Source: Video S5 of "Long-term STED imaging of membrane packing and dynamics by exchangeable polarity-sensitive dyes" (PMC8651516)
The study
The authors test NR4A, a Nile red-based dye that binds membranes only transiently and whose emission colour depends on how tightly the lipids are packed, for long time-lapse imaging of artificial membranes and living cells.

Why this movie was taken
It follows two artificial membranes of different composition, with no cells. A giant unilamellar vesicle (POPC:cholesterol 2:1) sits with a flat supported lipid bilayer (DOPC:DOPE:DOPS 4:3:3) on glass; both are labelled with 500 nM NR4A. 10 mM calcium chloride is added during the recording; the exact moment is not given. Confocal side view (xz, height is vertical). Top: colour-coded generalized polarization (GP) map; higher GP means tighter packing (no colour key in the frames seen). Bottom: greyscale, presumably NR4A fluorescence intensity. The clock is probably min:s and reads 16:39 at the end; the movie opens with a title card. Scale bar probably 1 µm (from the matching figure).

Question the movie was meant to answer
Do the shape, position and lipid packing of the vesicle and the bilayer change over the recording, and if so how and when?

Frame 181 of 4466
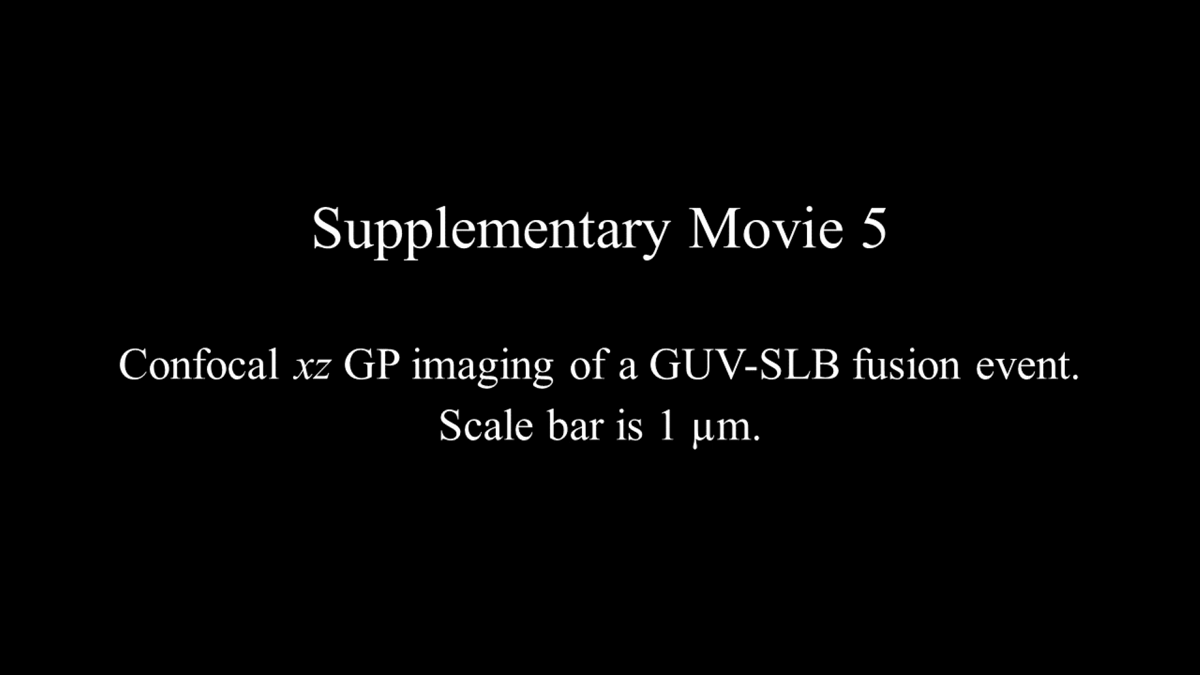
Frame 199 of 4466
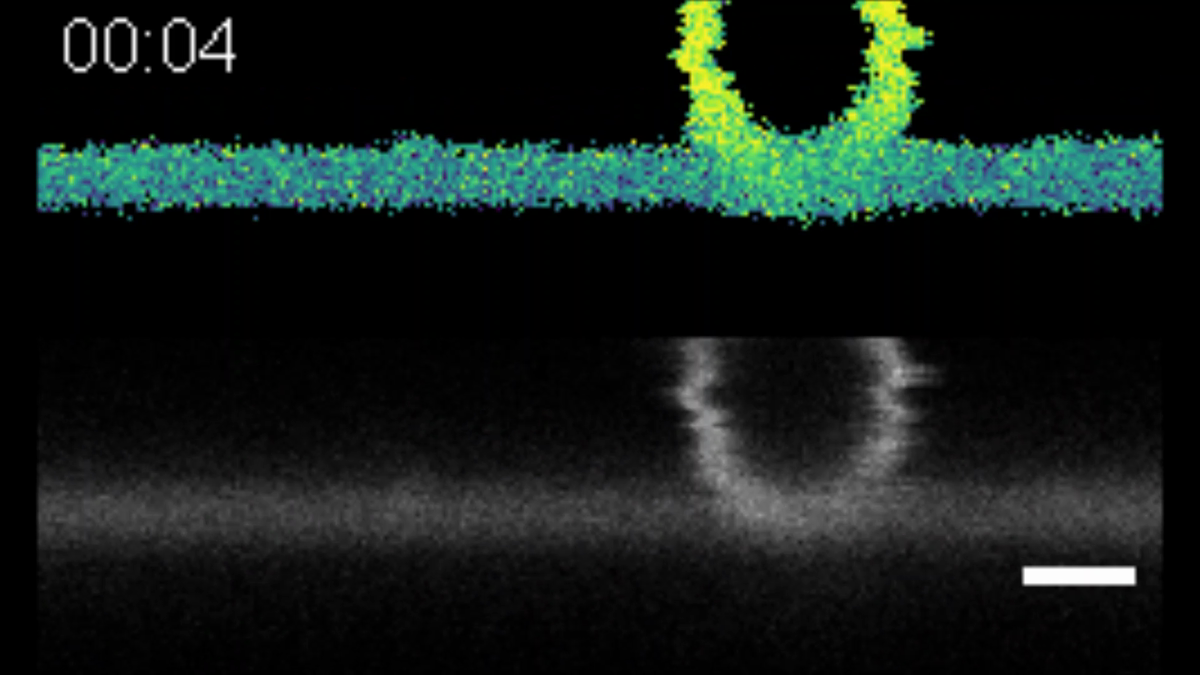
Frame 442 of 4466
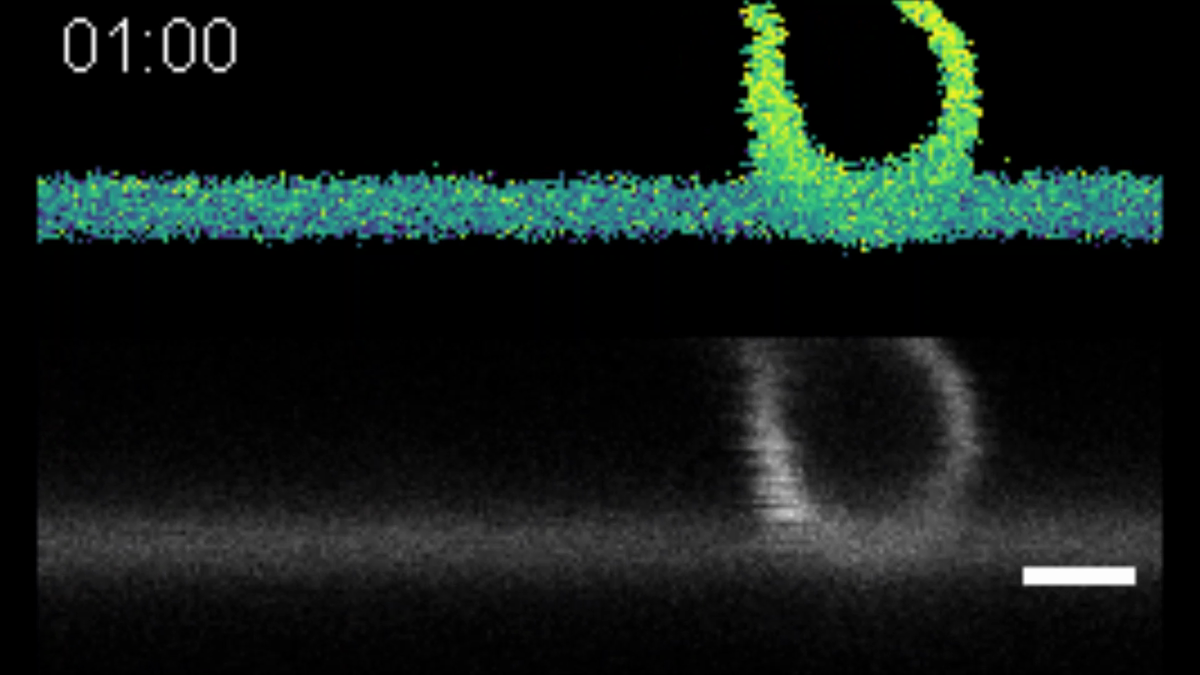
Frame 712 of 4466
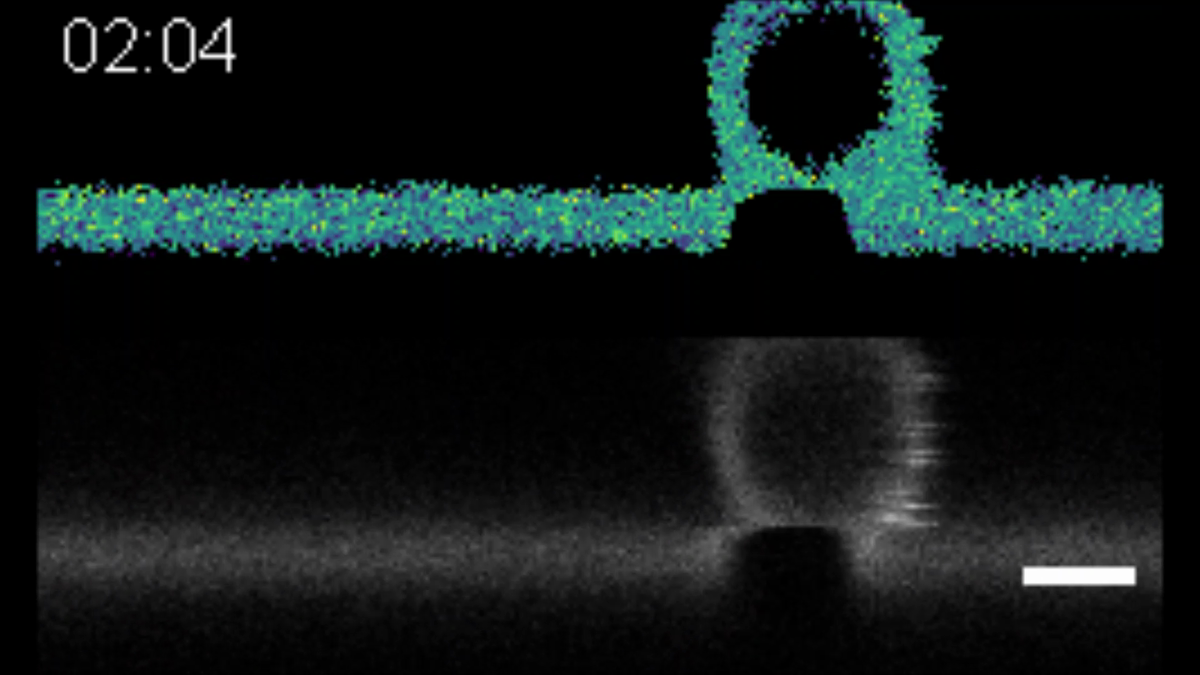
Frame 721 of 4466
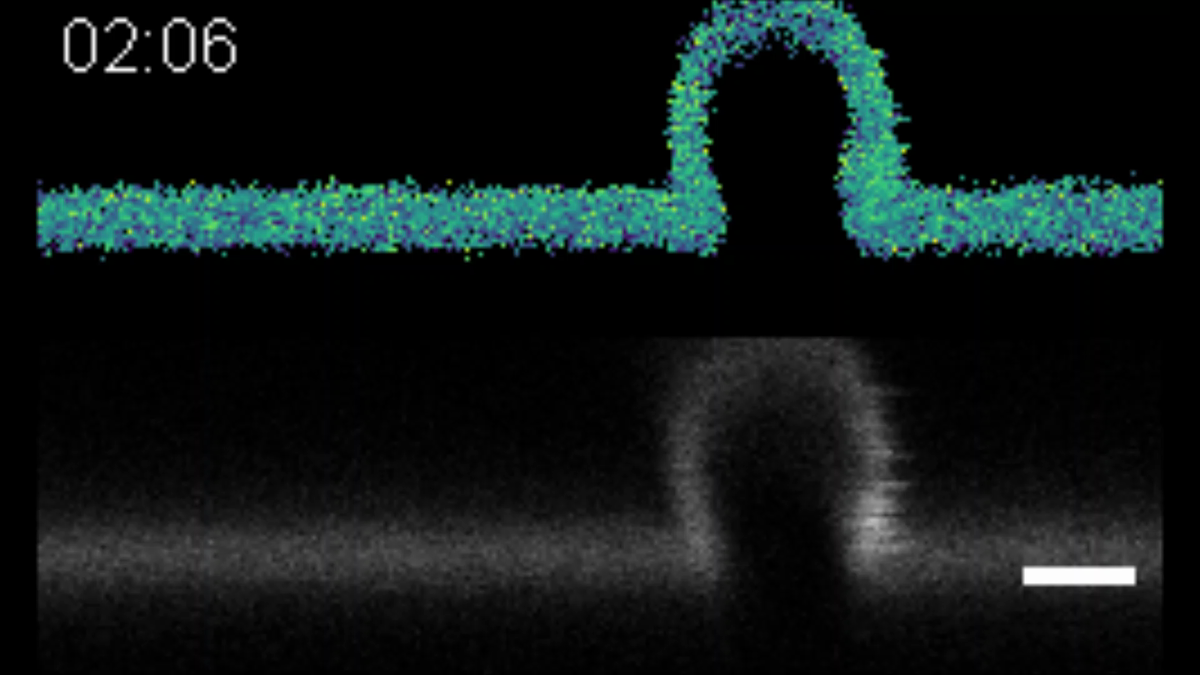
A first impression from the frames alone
Packing equalises over tens of seconds, which may reveal a tiny or intermittent lipid connection. Seen: wall GP falls from clearly high to nearly bilayer-like between about 01:10 and 01:32, on both walls, without a persistent sharp front. Established knowledge cited in the notes: lipids in supported bilayers diffuse at about 3 to 4 µm²/s, so a 2 µm vesicle should homogenise internally within about a second. Inference: the slow step is probably passage through the contact. Two-dimensional diffusion into a nanometre-scale stalk gives a rough time of several seconds to tens of seconds for this area, longer if cholesterol slows the lipids. The GP decay could therefore size a connection far below optical resolution, or reveal flickering or partial connections.

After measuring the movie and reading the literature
Docked vesicle slowly equalises with flat membrane
In one of two membrane bubbles, docking on a flat membrane was followed by a fall in lipid packing over about 20 s with no visible front, which fits lipids leaving through a small connection, but a wider contact with slower lipids fits almost as well and the speed cannot size it.

The bottleneck itself was not observed. Neither contact size nor lipid diffusion in the vesicle was measured, and this is one event: one of two vesicles in the movie.

What was seen is solid. The first vesicle starts more tightly packed than the supported bilayer, drifts slowly while it wobbles, then falls to near the bilayer value between about 72 and 94 s. The fall begins about when the vesicle stops moving. Both walls fall together, and five height bands reach their midpoint within 0.9 +/- 0.75 s of each other. There is no multi-second front.

A small connection is the leading explanation, at about 55%. The contact patch stays bright during exchange, although the same measure sees the later hole; a wide diaphragm should have lost this outer-leaflet dye (inference). After the second vesicle bursts, the bilayer clears most of the excess in about 4 s, suggesting lipid diffusion near 4 µm²/s (rough). At such a speed only a contact of nanometres drains this vesicle as slowly as seen.

The main rival, at about 30%, is a wider contact with slower lipids. A sphere model including the bilayer's own resistance gives height lags of 0.4 s for a 2 nm contact and 1.7 s for 500 nm, so the missing front does not choose between them. It rejects only a wide contact with all the resistance inside the vesicle. The bilayer beside the contact shows no convincing rise from outflowing lipid, which supports neither account.

The reader's hope of sizing the connection fails: a 10 s fall needs D of 3.4 µm²/s at 2 nm but still 1.6 at 100 nm, so a twofold error in diffusion hides a fiftyfold change in radius. Flicker is untested; scans about 1.9 s apart would miss it, and the curve does not require it.

An accelerating fall fits the whole curve better, but not one wall, and not the data from 76 s onward. I lowered it to 10%.

The other docked vesicle only drifted for about 160 s before bursting, so contact alone was not enough there. Smaller vesicles in S6 and S7 equalise faster, but fusion overlaps exchange.

The paper plots this fall in Fig. 5B and calls it lipid exchange during hemifusion. The bottleneck argument is already in print for arrested hemifused vesicles (PMC5374201). What remains is one protein-free example of a known kind.

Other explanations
1. Wider contact (100-500 nm) with slower, cholesterol-rich or calcium-PS-bound lipids, D about 0.8-1.6 µm²/s: about 30%. For: predicted height lag 0.8-1.7 s lies within about one error of the observed 0.9 +/- 0.75 s. Against: fast SLB recovery, no contact darkening. A wide contact with resistance only inside the vesicle predicts 3.6-5.3 s lag (300-500 nm) and is rejected.
2. Intermittent (flickering) connection: about 5%, untested. No steps visible, but scans about 1.9 s apart average faster flicker.
3. Lipid transfer through water, or dye or calcium effects, with no connection: about 5%. Against: the second docked vesicle only drifts (left wall 0.168 to 0.114 from 430 to 580 s), and SLB GP is constant. It may explain the drift before docking. The time of calcium addition is unknown.
4. Display or geometry artefact: about 5%. Against: little clipping, steady SLB, same fall in Fig. 5B. Unresolved: motion blur before 70 s, vesicle top entering view, lumen grey rising from about 10 to 13.7.
A contact that grows or multiplies during the fall is a variant of the main account, about 10%; the fit from 76 s onward gives it no support.

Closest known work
PMC5374201 (opened) is nearest: hemifused SNARE GUV pairs arrested by myricetin; whole-vesicle FRAP tau 71 s at radius 7.15 µm, apparent D 0.18 +/- 0.03 µm²/s (3 pairs) against 7-10 for free POPC; the authors conclude that a small merged area is the bottleneck. Same inference. Different: arrested state, proteins, two GUVs, labelled lipids. Left as new here: only a protein-free, calcium-induced GUV-SLB example, read by packing during one event.
PMC7615193 (passages opened): delay before stalk formation, not drainage rate.
PMC2849057 (large hemifusion diaphragms): not in the open collection.
PMC8631473, PMC5404929 (flickering pores) and PMC11365115 (pores in diaphragms): search hits only, not opened.

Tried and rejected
- Using the height lag to size the contact: with SLB resistance, modelled lags run from 0.4 s (2 nm) to 1.7 s (500 nm), against 0.9 +/- 0.75 s observed, so it has little power.
- SLB flank rise as proof of outflow: not convincing.
- Accelerating exchange: favoured by the whole curve, not from 76 s onward.
- Large diaphragm by contact darkening: not seen; the same measure sees the later hole.
- Colour clipping: too small.
- Lumen brightening as leak: confounded by the vesicle top.
- My S7 window counts mix several arrivals; Fig. S5 traces used instead. My S6 trace is noisy, a few bands on one vesicle.

